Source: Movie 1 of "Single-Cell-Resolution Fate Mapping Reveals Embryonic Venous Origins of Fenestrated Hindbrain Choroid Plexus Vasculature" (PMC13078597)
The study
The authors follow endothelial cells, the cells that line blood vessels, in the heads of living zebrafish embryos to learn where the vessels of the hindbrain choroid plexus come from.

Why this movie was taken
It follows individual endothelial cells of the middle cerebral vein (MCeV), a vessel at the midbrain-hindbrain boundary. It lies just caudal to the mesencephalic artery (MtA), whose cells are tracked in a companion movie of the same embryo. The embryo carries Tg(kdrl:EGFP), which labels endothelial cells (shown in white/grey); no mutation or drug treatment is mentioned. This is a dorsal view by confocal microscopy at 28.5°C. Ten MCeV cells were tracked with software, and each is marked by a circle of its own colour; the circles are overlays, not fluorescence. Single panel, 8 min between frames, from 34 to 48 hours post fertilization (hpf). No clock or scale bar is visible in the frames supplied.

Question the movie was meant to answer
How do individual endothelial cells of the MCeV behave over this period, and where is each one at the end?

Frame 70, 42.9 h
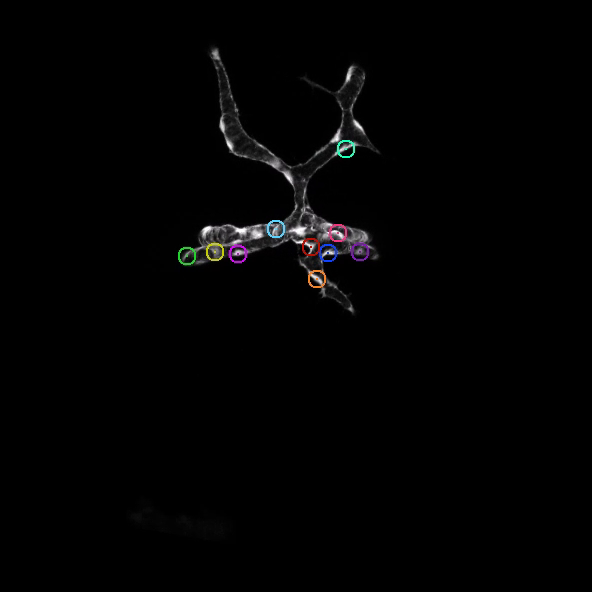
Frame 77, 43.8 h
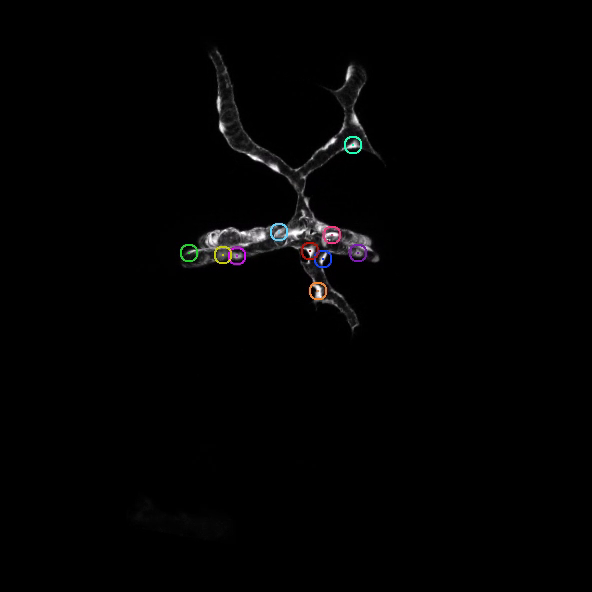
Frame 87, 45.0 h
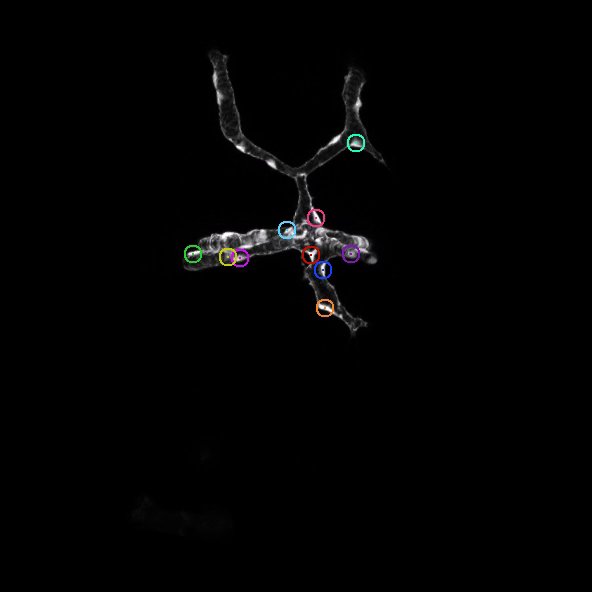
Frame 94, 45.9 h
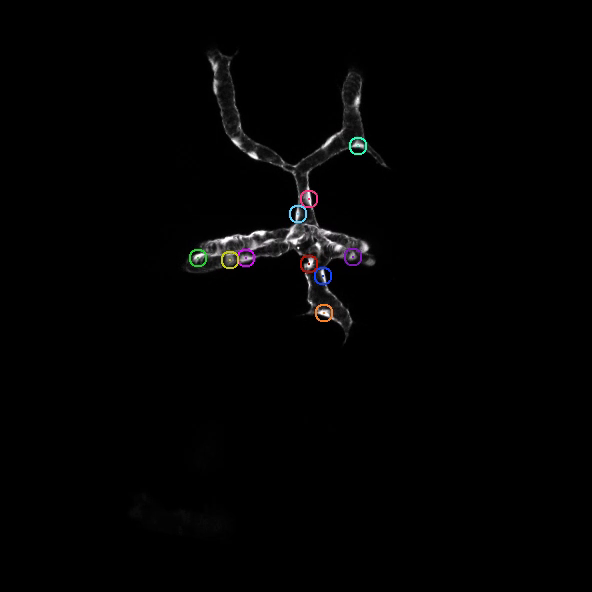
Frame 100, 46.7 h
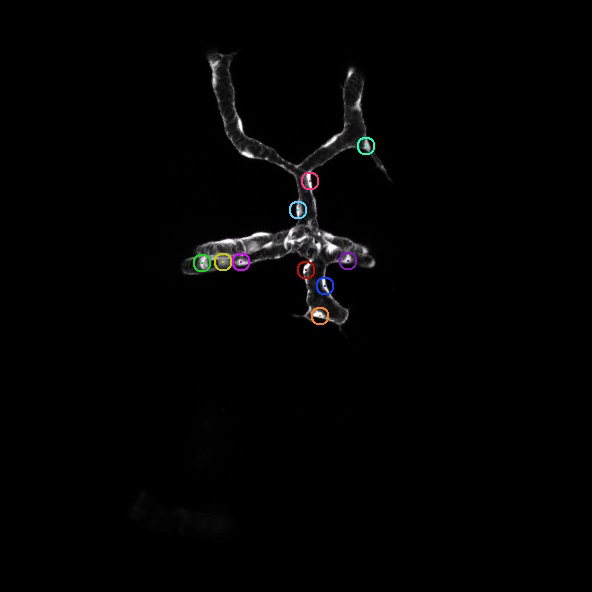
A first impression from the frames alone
A nearly closed vessel reopens as two new vein cells approach and enter it from opposite sides. Frames: after the first migrant leaves, the midline vessel narrows until its walls almost touch. It widens from the vein end at about 44.3-44.8 h, when one cell from each side sits at the two corners of its root. By 45.9 h these cells lie along opposite walls with a dim core between them. Inference: venous cell supply may rescue a link close to pruning, or returning flow may reopen the vessel and draw the cells in. The widened root at 44.3 h precedes full entry of either cell, so cell arrival alone may not be the trigger.

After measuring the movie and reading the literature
A pinched brain vessel reopens before cells enter
In one zebrafish embryo, a short midline brain vessel loses the visible cell bodies in its walls, pinches almost shut for about an hour, and clears again from the vein end roughly 25 minutes before the first, and an hour before the second, of two new cell bodies moves in from opposite sides.

The cause of this event cannot be tested here: there is no flow, dye, junction marker, depth or ablation, and there is one event in one embryo. What follows is what the pixels show.

A short midline vessel joins the MCeV/MtA junction to the rostral fork (MsV). Until about 41.5 h it is broad and partly double-channelled. Two bright cell bodies then leave it rostrally, one along each wall. The link thins from 22-26 px to 6-8 px (about 4-6 µm), and its lumen is unresolved in 6-14 of 34 rows during frames 73-82. Neighbouring vessels stay steady, and Movie 2, the same recording, shows the same pinch without circles on it.

Recovery has two steps. At frames 82-84 the lumen clears from the vein end and the waist slides rostrally. Pink crosses the root at frames 86-87 and light blue at 90-91, so 2 of 2 cell bodies arrive after this step, when EGFP in the link is still at its minimum. The calibre then holds, and the rostral third even narrows to 9.5 px by frame 91. The larger, lasting gain, to 16-19.5 px, comes at frames 91-99, as the cells enter and pass.

The first step argues against cell bodies as the trigger. The second fits a role for the cells in keeping and widening the tube, although their own thickness adds to the width. A bright strip from the right-corner cell also reaches the waist from about frame 78, so a leading process could have started the opening. I still favour pressure-driven clearing of a collapsed tube, at about 55%, with cell-driven opening or stabilisation at 30%. Rescue from pruning is not shown.

Two limits matter. In frames 81-84 the pink MCeV and magenta MtA tracks sit on one projected blob, so the origin of one of the two entrants is open. And among nine wild-type 43 hpf stills in Figs 3 and 4, the link looks narrow in about four by eye, broad, split or doubled in five: a pinch in every fish is not established.

The paper plots both tracks but shows only 34, 41 and 48 hpf. The nearest opened paper, PMC4401649, reports lumens that collapse and reform during zebrafish vessel remodelling; PMC6294260 reports venous cells moving into a perfused vessel. What is left as new is their order in this brain link. Imaging blood cells and junctions between 42 and 47 h in several embryos would decide it.

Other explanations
1. Incoming cells open or stabilise the link (about 30%, raised). For: second-step widening at frames 91-99 with the cells; a bright process, probably of the right-corner cell, on the wall 5-6 frames before clearing. Against: 0 of 2 cell bodies is inside when the lumen clears. Rescue from pruning as such is untested: nothing shows the link was about to be lost.

2. Rotation, flattening or projection of the tube (about 10%). For: 2D display only; caudal widening while the rostral part narrows could partly be a change of shape or position. Against: loss and return of a visible core as well as width, with stable neighbours. Depth cannot be checked.

3. Other or unknown (about 5%), such as a brief change in heart output; no flow record exists.

Sub-question, not exclusive: does flow draw the cells in? Untested; flow direction is unknown.

Sub-question: are both entrants vein cells? The pink MCeV circle (Movie 1) and magenta MtA circle (Movie 2) are 2.9-4.0 px apart in 4 of 4 frames 81-84, on one projected blob, after pink steps about 8 px at frame 81. A swap is possible for 1 of the 2 entrants. The entrant's brightness fits pink better, by eye only.

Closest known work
Nearest: PMC4401649 (opened, passages). In zebrafish SIV plexus pruning, lumen collapses, and in the transient unicellular state of anastomosis and regression it collapses and reforms in rapid succession, needing continuous blood pressure. Same: reversible collapse in a live zebrafish vein network. Differs: other vessel; tied to unicellular tubes, which cannot be judged here.

PMC6294260 (opened, passages): venous flow promotes upstream migration of venous cells into newly connected trunk ISVs, displacing the former cells. Same: perfused tube first, venous cells later. Differs: trunk; no pinch in the passages read.

PMC4401640 (opened, passages): stenosis, then cell retraction, as steps of regression. Differs: here the vessel recovers.

PMC3419171 (opened, passages): midbrain pruning after an irreversible flow drop. Differs: recovery, flow unknown.

PMC13078597 (source, opened): same cells and destination; lumen not described in the passages read.

PMC3795766, PMC7840183, PMC10229134 (abstract openings only): eye pruning; mCP vessel formation.

Left as new: the order of events in one named brain link, collapse after cells leave, clearing from the vein, then one cell entering along each wall with further widening.

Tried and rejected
Frame repeats, drift, bleaching, focus as causes: rejected. Circle overlays faking walls: rejected with Movie 2. Cell-body arrival as trigger of the first clearing: rejected for 2 of 2 bodies by timing, stable under three lumen settings. Single-step reopening: rejected, it has two steps. Complete closure: not claimed. Pinch as a general 43 hpf stage: not established, about 4 of 9 stills look narrow. Independent repeat in Movie 3: starts too late. Identity of the right-hand entrant: unresolved. Literature searches for a reopened pruning vessel: no direct match in the results returned.

